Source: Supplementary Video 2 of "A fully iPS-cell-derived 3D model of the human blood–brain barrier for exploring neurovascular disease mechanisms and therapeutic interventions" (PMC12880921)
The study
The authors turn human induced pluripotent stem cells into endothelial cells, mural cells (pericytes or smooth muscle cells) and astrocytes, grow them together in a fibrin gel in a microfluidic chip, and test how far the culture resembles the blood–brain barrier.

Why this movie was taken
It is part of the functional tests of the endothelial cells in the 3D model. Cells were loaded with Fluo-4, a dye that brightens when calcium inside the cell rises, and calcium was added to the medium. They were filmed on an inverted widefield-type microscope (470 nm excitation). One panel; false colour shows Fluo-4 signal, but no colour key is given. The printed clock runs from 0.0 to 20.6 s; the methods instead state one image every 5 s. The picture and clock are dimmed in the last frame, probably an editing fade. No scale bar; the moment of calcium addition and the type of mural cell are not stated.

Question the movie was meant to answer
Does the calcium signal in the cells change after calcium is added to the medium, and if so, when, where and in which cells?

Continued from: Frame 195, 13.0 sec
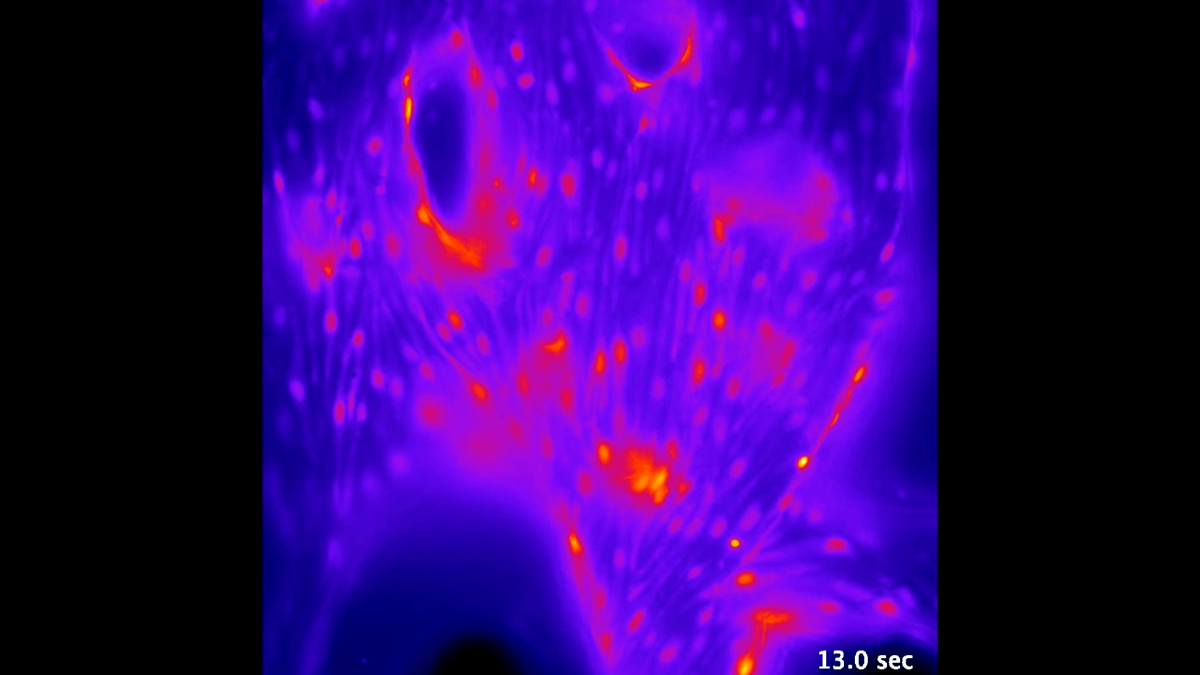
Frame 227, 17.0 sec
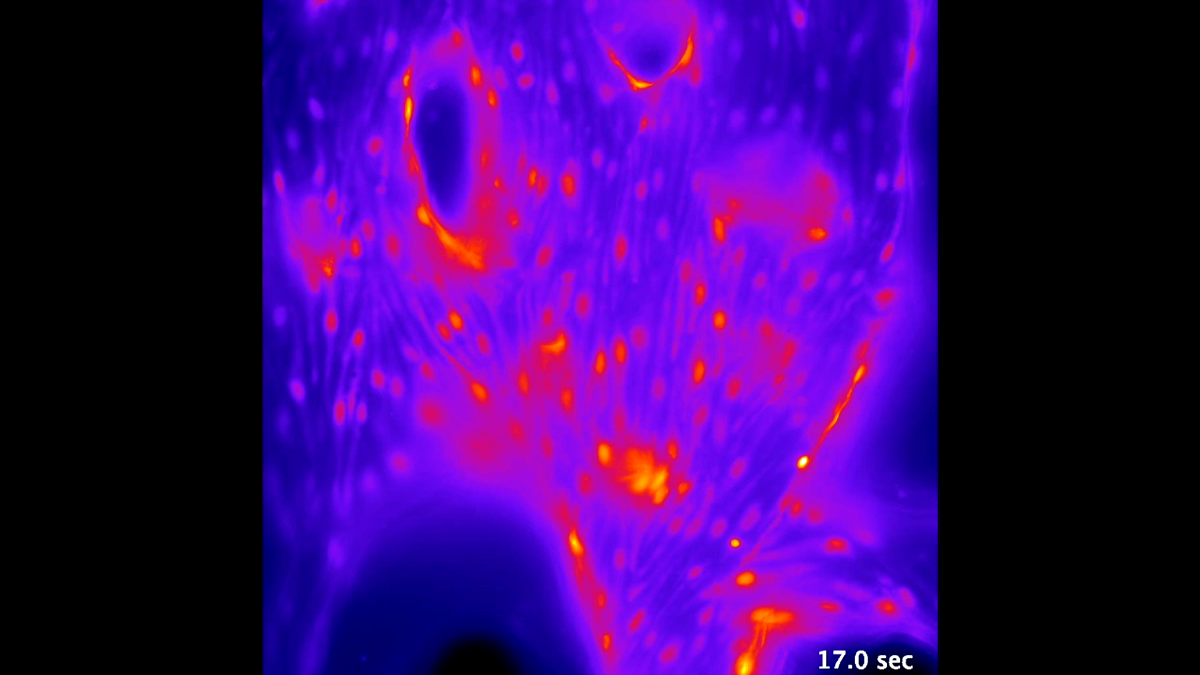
Cytosolic calcium is still rising across the culture, though the earliest responders have slowed. Cells that led the response now gain signal at about half their pace of the previous interval, most clearly at the lower rim of the oval gap, while the typical cell climbs only slightly more slowly than before and none falls back. In the leaders the pumps, which speed up as calcium climbs, probably come closer to matching entry. In most other cells entry still exceeds removal. Display saturation affects little more than the brightest cell body on the free edge; dye saturation remains possible in other bright cells.

The clearest newcomer is a cell at the lower border of the pale area, which brightens around the middle of the interval, while its neighbours there rise slowly. Two cells on the far wall of the oval gap also strengthen. This isolated recruitment again favours cell-by-cell thresholds over a travelling wave. Along the tract's free edge, signal fills in between the bright bodies, so the thin parts of these cells are elevated too, and bodies beyond both ends of the line begin to climb. The bodies at the upper end do not rise in order of distance, which gives a simple relay little support.

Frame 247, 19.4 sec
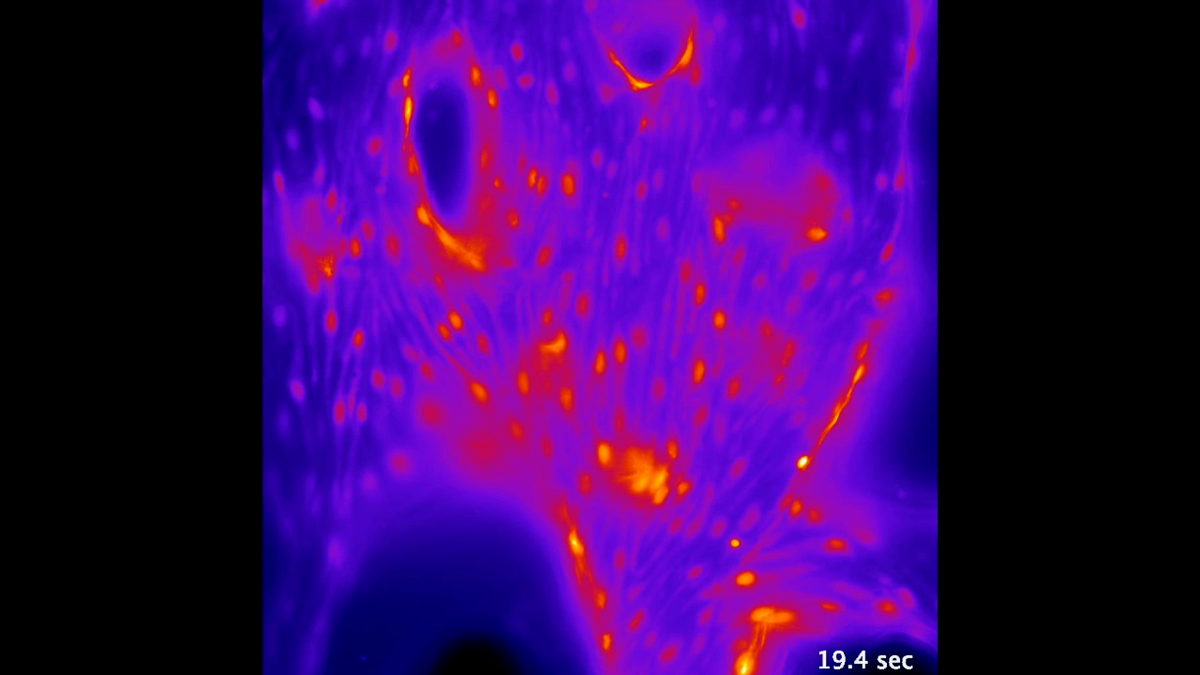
Most cells are still raising cytosolic calcium until the picture starts to dim, at a pace close to that of the previous interval. Fluo-4 climbs most in a cell body just above the bright line on the tract's free edge, in the small bodies below its lower end, along the opposite edge of the lower tract and in the lower bundle. The lower rim of the oval gap and some mid-tract bodies are nearly level, and the cluster where the tract narrows gains only slowly. Cells are therefore at different stages: early responders probably approach a balance of entry and pumping, while late ones still take in more than they remove. No front appears, and no responding cell clearly recovers.

If each 0.2 s step stands for a 5 s image, calcium has been rising or high for more than six minutes, which would favour sustained entry over a single store release; about 15 s of real time would leave both open. The slight darkening that begins at about 19.2 s affects the whole culture evenly, so it is probably the start of the editing fade, not calcium being cleared.

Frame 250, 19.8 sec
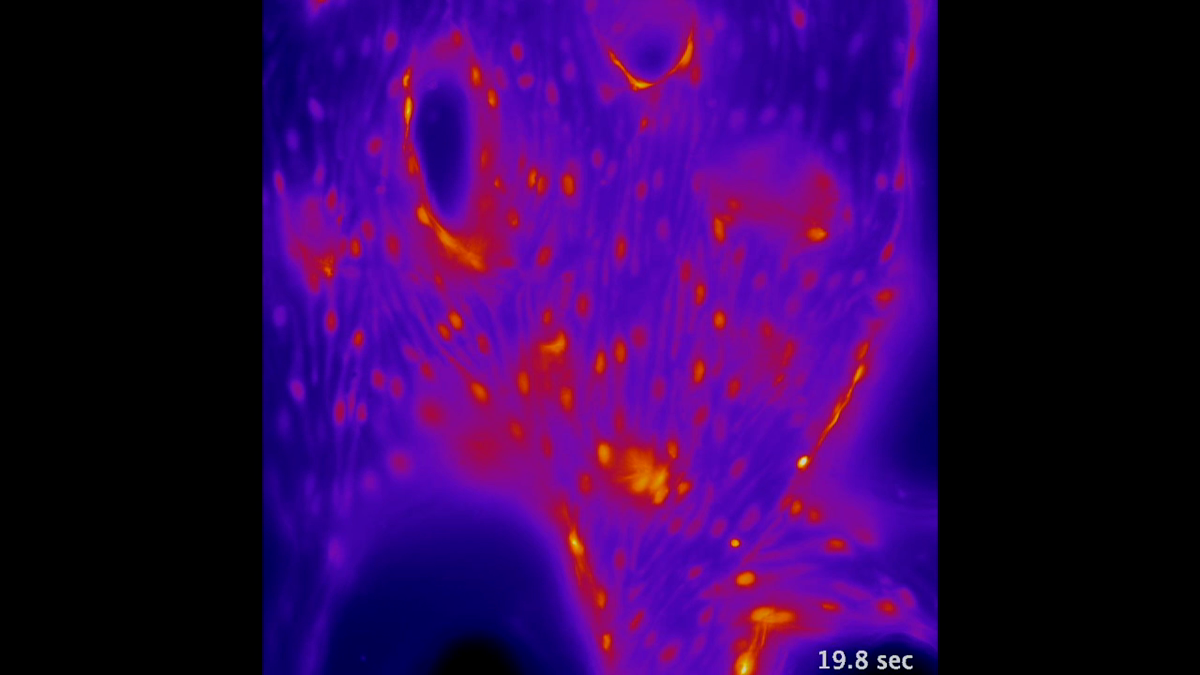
The cells lose brightness to the editing fade, not to calcium clearance. Fluo-4 signal drops together in responding cells, low spindle cells and the diffuse glow. Under that shared dimming, the cells that had been climbing fastest, such as the small bodies beyond the ends of the bright line on the tract's free edge, still gain very slightly on neighbours of the same brightness. Their calcium therefore probably keeps rising, while early responders at the oval gap and in the cluster where the tract narrows hold about level. No new group of cells is recruited, and none drops out ahead of the rest.

Entry therefore probably still exceeds pumping in the late responders, but a small recovery shared by all cells could be hidden under the fade. From here, absolute brightness no longer reports calcium; only a cell changing relative to its neighbours does.

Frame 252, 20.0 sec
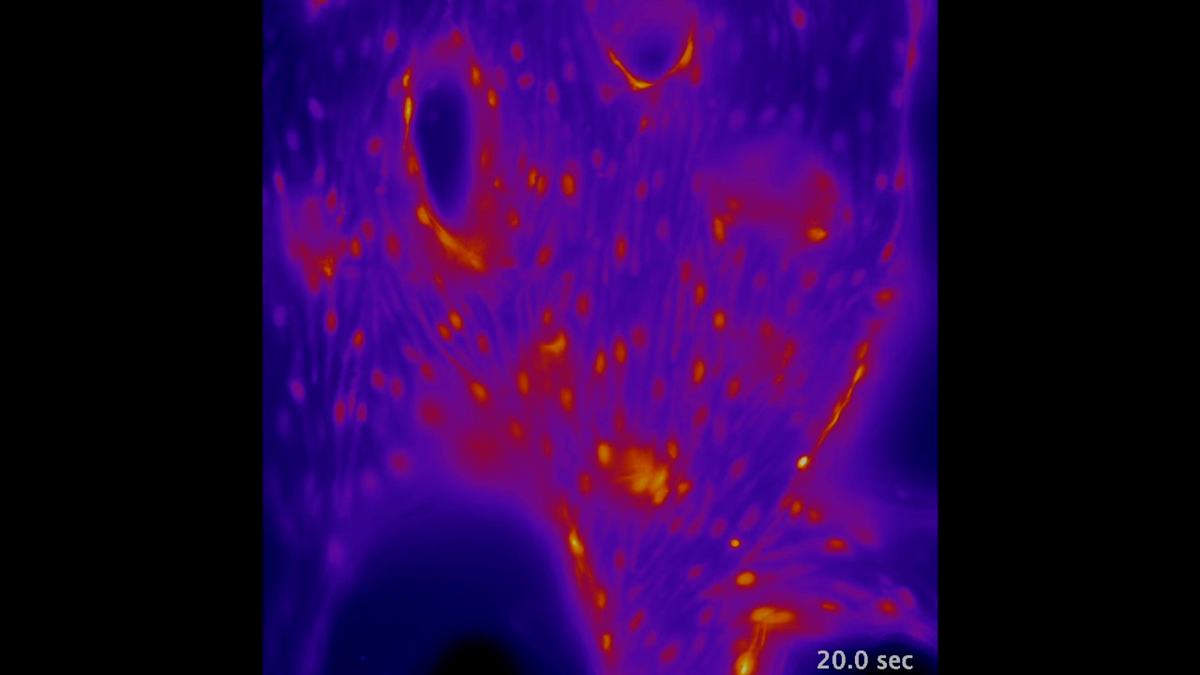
The cells show almost no calcium change over this step. Fluo-4 signal falls a little further in responders, low spindle cells and diffuse glow alike, and the clock dims with them, as the editing fade would produce. The strongest cells at the rim of the oval gap, in the cluster where the tract narrows and along the tract's free edge still stand out from their neighbours. The late risers at the ends of the bright edge line gain a trace on cells of equal brightness, so their slow climb probably continues. The loose group of cells to the side of the oval gap dims in step with the spindle cells beneath it, so it is not clearing calcium ahead of them.

A single 0.2 s step is also too short to expect much pumping or store refilling to show; if it stands for 5 s, the preserved pattern would mean that no responder recovers quickly on its own. A small recovery shared by all cells remains possible.

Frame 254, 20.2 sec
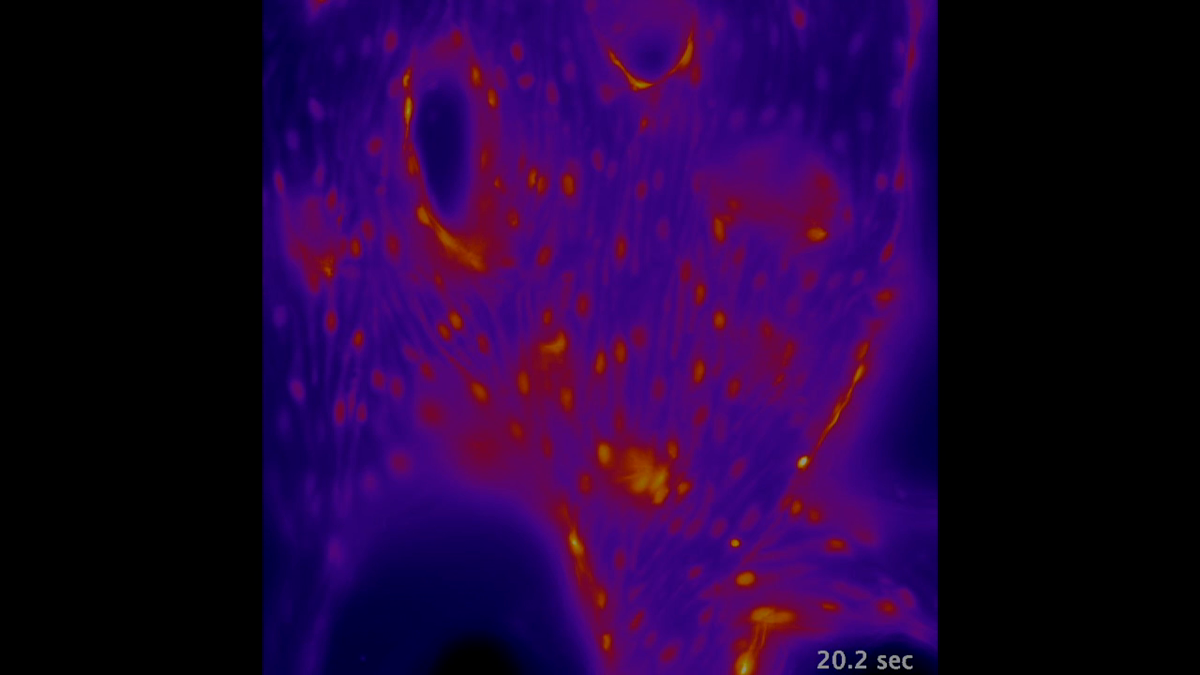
The cells again dim together under the editing fade, with only a trace of calcium change beneath it. Fluo-4 signal drops further in the bright line of cells along the tract's free edge, the low spindle cells and the printed clock alike. The small cell bodies below that line dim slightly less than cells of equal brightness elsewhere, as expected if their late calcium rise is still creeping on. A recovery led by faster-pumping cells should have shown the opposite, a responder falling behind its equals, and none clearly does, though a small loss shared by all cells would stay hidden.

The oval gap and the edge cells also keep their outlines, so no contraction accompanies the raised calcium over this step. That is weak evidence about mural cells: they cannot be identified here, and calcium-driven shortening generally takes seconds to minutes, longer than 0.2 s and possibly longer than 5 s.

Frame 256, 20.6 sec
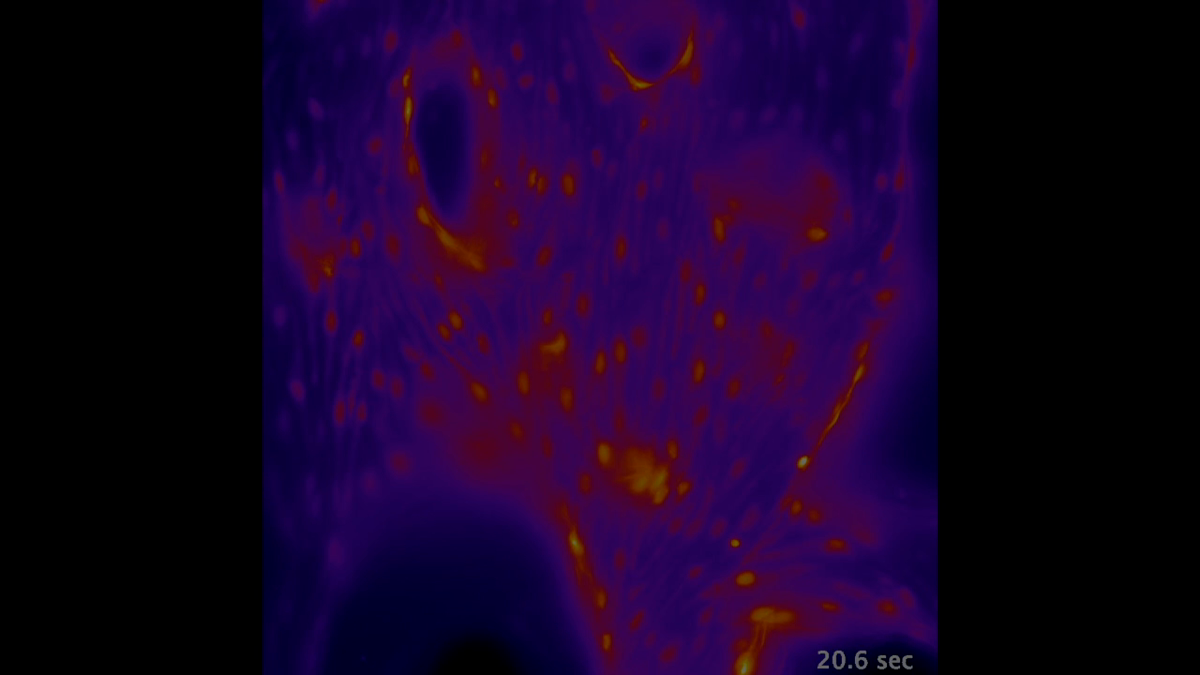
The cells end the movie with cytosolic calcium raised and, in the late responders, probably still creeping up. Fluo-4 signal falls further in responders, low spindle cells and the printed clock together, so the drop is the editing fade. The cells along the tract's free edge, around the oval gap and in the cluster where the tract narrows remain the strongest, and none clears calcium ahead of its neighbours.

Over the whole movie, calcium rose in nearly every visible cell body from about 3.6 s on the clock, to a typical display signal near 1.9 times its start by 19.0 s, most strongly at these sites. Early responders slowed, but there was no culture-wide plateau and no clear recovery before the fade. That fits added calcium entering through membrane channels faster than it is removed. Store release could have contributed: in rat pulmonary artery smooth muscle, raised external calcium itself triggers it through the calcium-sensing receptor (PMC3050794). The movie cannot say which cell types responded, and without a timed addition or a control without added calcium, it cannot prove that the addition caused the rise.

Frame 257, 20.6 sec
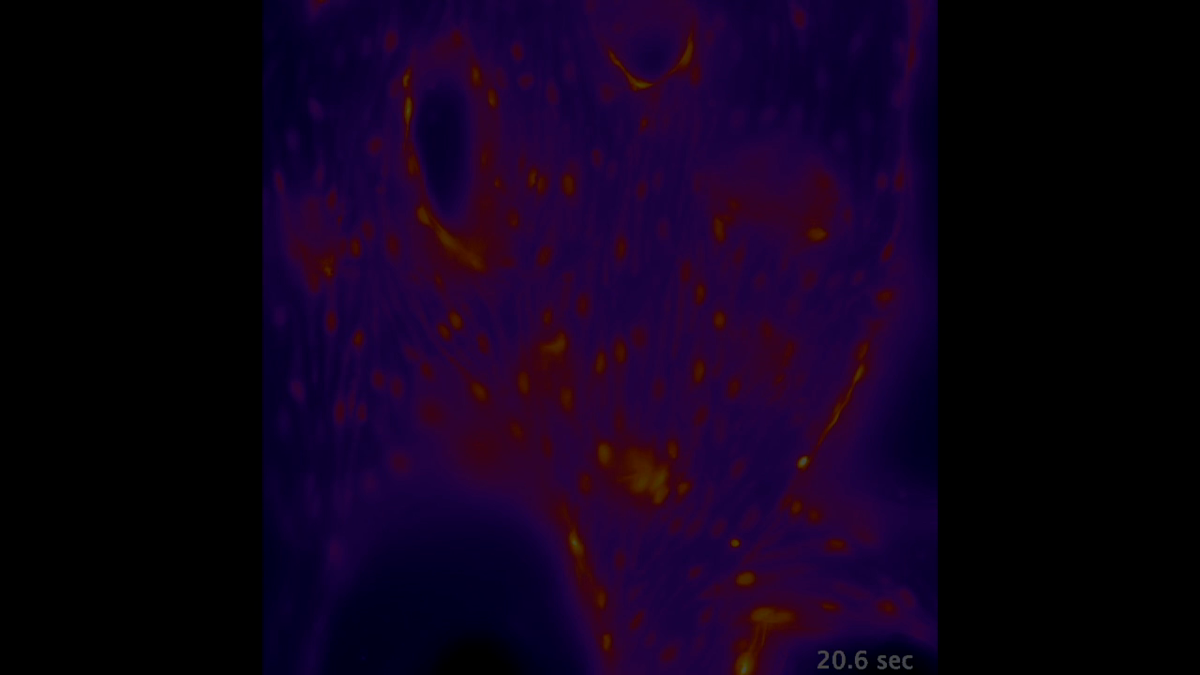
The cells show no new calcium behaviour here: the clock stays at 20.6 s while Fluo-4 signal dims in responders, low spindle cells and the printed time alike, so this is probably the last image held under the editing fade. The slight gains of late responders over equally bright neighbours also stop, as a held image requires. The cells along the tract's free edge, around the oval gap and in the cluster where the tract narrows keep their outlines and their rank, but that adds nothing about whether calcium entry still exceeds pumping, or whether mural cells contract.

The last undimmed view of the cells is at 19.0 s, with calcium still rising in most of them. Whether it later levelled off, cleared, oscillated or stayed high lies beyond this movie.

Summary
Cells hold cytosolic calcium low by pumping it out or into stores; added calcium steepens the inward gradient, so cells with open entry channels should gain calcium until pumping catches up. In this endothelial, mural and astrocyte culture, cells kept a low Fluo-4 signal to about 3 s, apart from a few bright bodies and a brief sag over the thick middle of the tract. From about 3.6 s calcium began rising at the rim of the oval gap and where the tract narrows, then around the upper gap and in scattered bodies. Recruitment widened by 9 s and reached the free edge strongly by 13 s. Early responders then slowed, but the typical cell kept climbing at nearly the same pace until the fade began at 19.2 s, so the culture as a whole reached no plateau. Nearly every visible cell body rose, typically to about 1.9 times its starting display signal, and none clearly recovered. Sustained channel entry, perhaps with store release, probably explains this best. These are clock times; if each 0.2 s step represents 5 s, the sequence lasted over eight minutes.

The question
The movie answers this partly. Calcium signal clearly rises: compare 0.2 s with 9.0 s and the undimmed 19.0 s view. Onset lies near 3.6 s on the clock. The strongest responders lie at the gap margins, where the tract narrows, along the free edge and in the lower bundle; weaker gains are widespread, including spindle cells, while the dark gel and gap interiors barely change. Focus changes may contribute early, but stable outlines make them an unlikely main cause. Which cells respond is unanswered, because Fluo-4 does not distinguish cell types. Without a timed addition or a no-calcium control, the movie cannot prove cause, and uncertain frame timing leaves the true delay unknown. The dimming from 19.2 s is editing.

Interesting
1. Cells at gap rims and the free edge end among the strongest responders. In the blood-flow movie of the same model, blood-filled tubes run around rounded islands without blood, so these rims are probably vessel side walls. Such cells may meet added calcium sooner or feel more tension, but a wall seen edge-on also stacks more dye in depth. I am confident of the pattern, not its cause. Confocal imaging with a ratiometric dye, a perfused tracer and endothelial and mural markers would test it.

2. Along the free edge, one cell passes half its rise near 11 s, a body further up near 12 s, and the stretch between slightly later; still further bodies follow at about 14–15 s, but not in order of distance. Chains of human endothelial cells relay calcium in about 1.8 s per cell (PMC3531288), so the delays allow a relay if the clock is real, but the order favours independent thresholds. My confidence in a relay is low. Time-stamped faster imaging, gap-junction blockers, apyrase and stimulation of one edge cell would separate them.

3. Calcium keeps rising without clear oscillation or recovery. Store-operated entry could explain this: in human brain endothelial cells with emptied stores, restoring external calcium evokes entry that Orai1 blockers largely suppress (PMC9739010). Calcium-sensing receptors, another open channel or cell stress could too. I am confident of the continued rise, unsure of the mechanism. Longer filming, calcium washout, store-operated channel and receptor blockers, ionomycin calibration and viability staining would test it.

